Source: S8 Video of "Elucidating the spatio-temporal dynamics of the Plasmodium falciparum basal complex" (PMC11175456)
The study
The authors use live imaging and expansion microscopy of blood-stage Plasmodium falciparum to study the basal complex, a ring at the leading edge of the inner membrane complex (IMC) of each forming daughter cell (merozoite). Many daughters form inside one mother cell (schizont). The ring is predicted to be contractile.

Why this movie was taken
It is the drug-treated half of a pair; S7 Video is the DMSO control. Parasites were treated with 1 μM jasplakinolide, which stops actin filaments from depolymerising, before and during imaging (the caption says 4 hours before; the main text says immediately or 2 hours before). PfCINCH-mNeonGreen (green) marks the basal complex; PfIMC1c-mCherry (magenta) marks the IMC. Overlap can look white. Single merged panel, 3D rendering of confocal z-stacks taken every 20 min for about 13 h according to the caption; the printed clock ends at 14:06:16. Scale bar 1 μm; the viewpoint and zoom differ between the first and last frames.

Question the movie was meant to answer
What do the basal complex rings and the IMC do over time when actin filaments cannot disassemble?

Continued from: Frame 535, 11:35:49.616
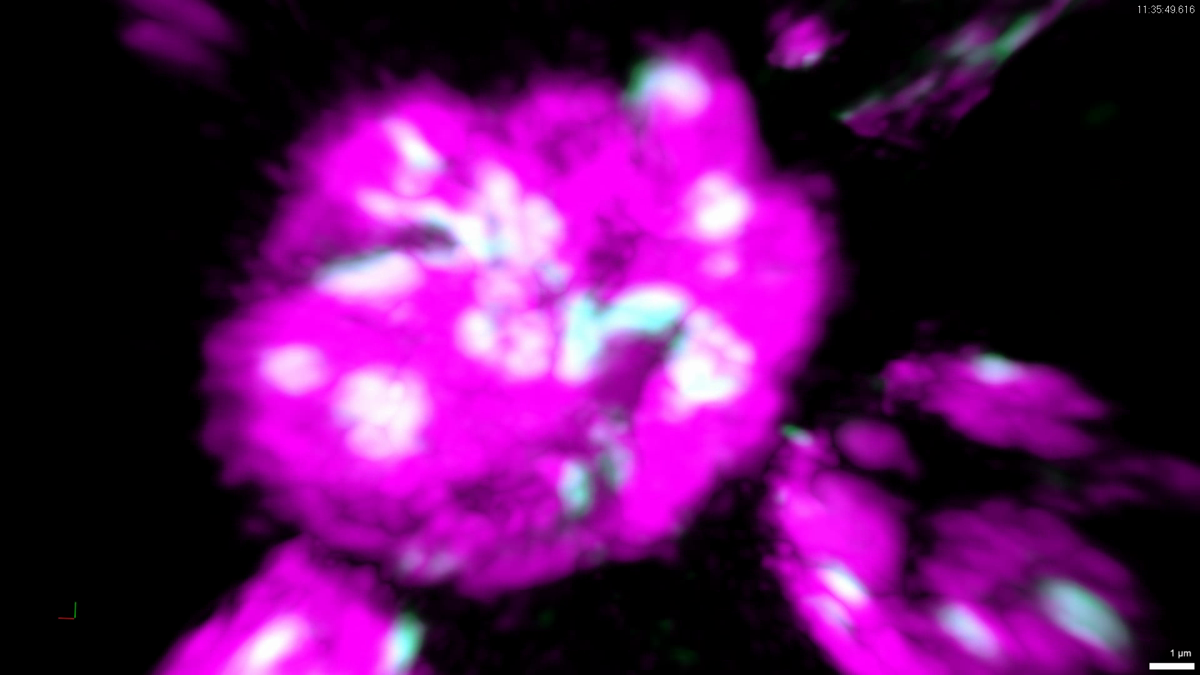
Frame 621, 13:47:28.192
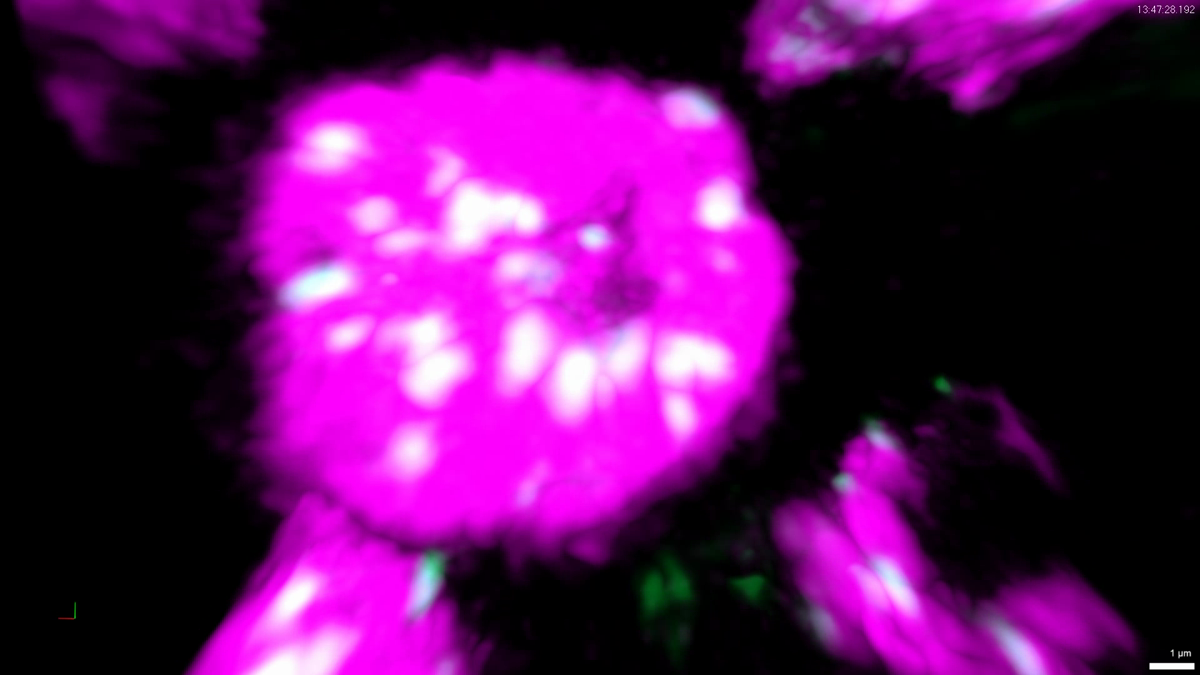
The study schizont's remaining open basal rings now close down, so constriction spreads through most daughters despite jasplakinolide. The central PfCINCH arch is still open at 11:54, folds into a Y-shaped patch by 12:13, shortens to a bar by 12:32 and is replaced by separate compact bodies by 13:47. A ring-like body on the right flank has only a pinhole at 12:32 and none at 12:51, though it later splits into lobes and may hold more than one ring. The slit-like structure shortens to two adjoining compact bodies by 12:51, so it was either one closing ring or two rings seen edge-on. About twenty PfCINCH-rich patches, mostly 0.6-1.5 µm long, now dot the schizont with no open ring in the PfCINCH signal. My suggestion that these late rings might close incompletely is weaker; staggered timing fits better. Openings below the resolution limit could persist, and completed separation is not resolved.

The schizont also rounds up, its uppermost lobe drawing into a smoother outline, as some late schizonts do before egress, though none is seen.

In the segmented neighbour, several PfIMC1c bodies fade or leave, one shrinking to a thin strand. Dispersal, movement out of the volume or degeneration could explain this. The elongated daughters that remain keep compact PfCINCH, as do those of the second neighbour. Actin filament disassembly therefore seems dispensable for ring narrowing, provided the drug acted, but normal speed requires the control.

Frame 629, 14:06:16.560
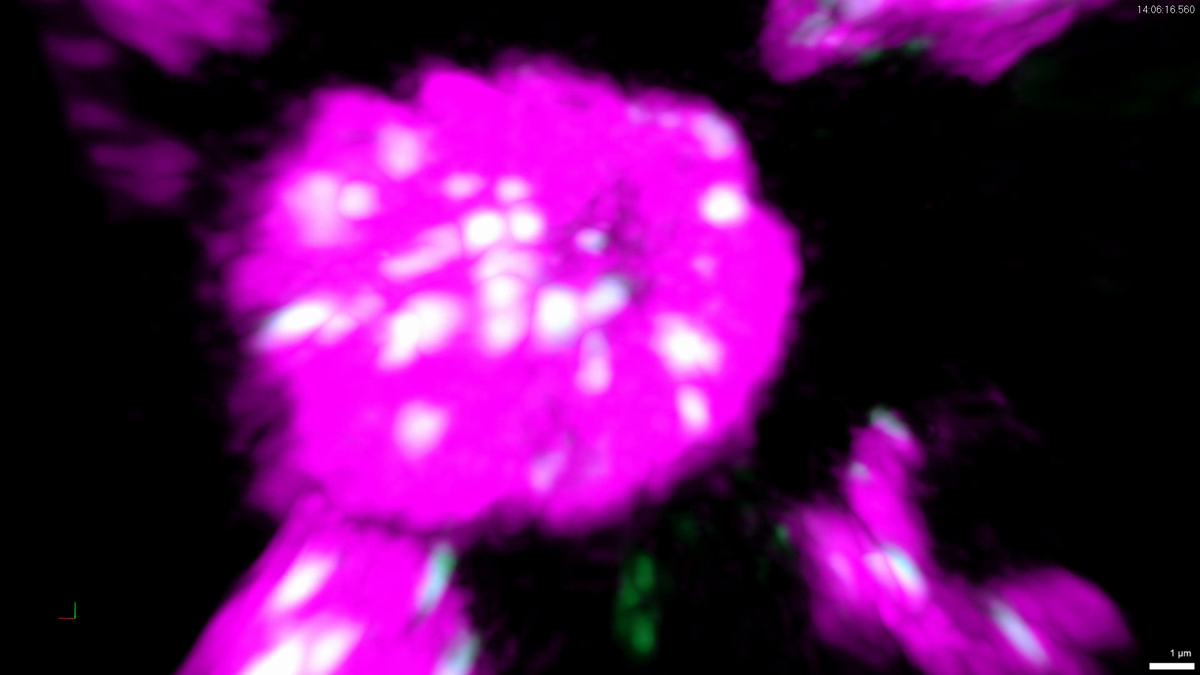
The study schizont's daughters keep their basal rings closed down at the last time point, so the constriction holds rather than reversing. PfCINCH stays in compact bodies with no open ring, and several near the centre are now rounder and distinct, about 0.7-0.9 µm across. Their regrouping could be further narrowing, daughters shifting, or a small turn of the cell. The PfIMC1c-poor area beside them has partly filled in, possibly as daughters move over the residual body. Nothing has egressed.

The schizont's upper-left outline is lobed again and slightly broader, so the rounding I linked to late schizonts did not last. In the segmented neighbour, the thin PfIMC1c strand and its PfCINCH tip are almost gone, while the remaining daughters keep compact PfCINCH.

Across the movie, rings stay wide for hours, the IMC builds up behind them, and they then narrow under jasplakinolide. If the drug did stabilise actin here, which this movie does not report, filament disassembly is not essential for ring narrowing. Complete separation and normal timing remain unproven.

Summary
The schizont builds many daughters at once, each with a PfCINCH-marked basal ring leading its IMC inward. Early rings are open and about 1 µm rim to rim; one pair followed on the same face widens to nearly 1.2 µm by 3:45. From 4:23 the opposite face is seen, where the clearest rings are about 1.6-2.0 µm. PfIMC1c is faint until about 6:16, then collects on and behind the rings, forming scalloped lobes 1 µm or more deep by 8:27-8:46 and at least 2 µm deep by 9:24, as expected if the scaffolds lengthen behind still-open rings. From about 10:01 to 12:51 the rings narrow at staggered times into compact bodies, about twenty of which dot the schizont by 13:47. At 14:06 they remain compact and the schizont has not egressed.

A strongly labelled neighbour follows a similar order earlier, with individual daughters visible by 5:19, and a second neighbour goes from a PfCINCH mesh at 9:24 to compact bodies by 11:17. The parasites are therefore asynchronous. Early ring shapes changed with viewpoint, so the later, sustained loss of openings is stronger evidence than any single shape.

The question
The movie answers this largely: with jasplakinolide present, rings expand (2:30 to 3:45 in one pair), PfIMC1c scaffolds build up behind them (7:12 to 9:24), and the rings constrict. The best case is the lower-margin ring, steady at about 1.3 µm until 9:43, about 0.9 µm with a slit at 10:20, without a hole by 10:39 and compact by 11:17. The openings are lost in the PfCINCH signal itself, so bright PfIMC1c is not hiding them, although holes below the resolution limit could remain. The DMSO control, S7, runs through the same sequence: rings average about 0.9 µm at 1:15 and 1.6 µm at 3:45, PfIMC1c appears on them from about 5:40-6:35, and openings are gone by about 11:00. The treated schizont reaches each stage up to about an hour later, but its rings first average 0.9 µm about an hour later too, so the pace is similar. With one schizont each, a modest slowing cannot be excluded.

This argues that ring expansion and narrowing do not need actin filaments to disassemble, provided the drug acted. No actin marker here confirms that, although 1 µM jasplakinolide stabilises filaments in this parasite within 30 minutes (PMC6688858). It does not exclude a role for intact filaments or for myosin. Daughter separation is unproven, and it matters: merozoites lacking actin-1 often stay joined (PMC5557482). In S7 the daughters are individually outlined at 14:06, whereas here saturated PfIMC1c hides their borders.

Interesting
1. The study schizont has wide PfCINCH rings for about six hours before PfIMC1c becomes prominent. S7 shows the same delay, so it is probably normal rather than a drug effect. In *P. berghei*, IMC1c is assembled after the pellicle forms (PMC4200347), so late alveolin recruitment would fit. I am fairly confident of the delay, less of its cause. Expansion microscopy with an IMC membrane marker such as GAP45, at matched stages, would separate late recruitment from late expression.

2. The strongly labelled neighbour's daughters are distinct at 5:19, yet several remain clumped almost nine hours later while others fade or leave. Jasplakinolide, light damage or failed egress could retain them. Parasites lacking actin-1 still egress, but their merozoites remain conjoined (PMC5557482), so incomplete separation is one candidate. I am fairly sure of the clumping, unsure of the cause. Vacuole and red cell membrane markers, with DMSO and unimaged controls, would test this.

3. By the printed scale bar, the schizont's labelled area spans about 9-10 µm up to 3:45 but 12-15 µm later, and the widest rings approach 2 µm. In fixed parasites, rings peak near 0.96 µm (PMC10317984). S7 shows equally wide rings and spans, so this is not specific to the drug. Flattening of live cells, or a scale bar that does not hold for every depth of the 3D view, could explain it. Confidence in absolute sizes is low; measuring in the raw stacks would decide.

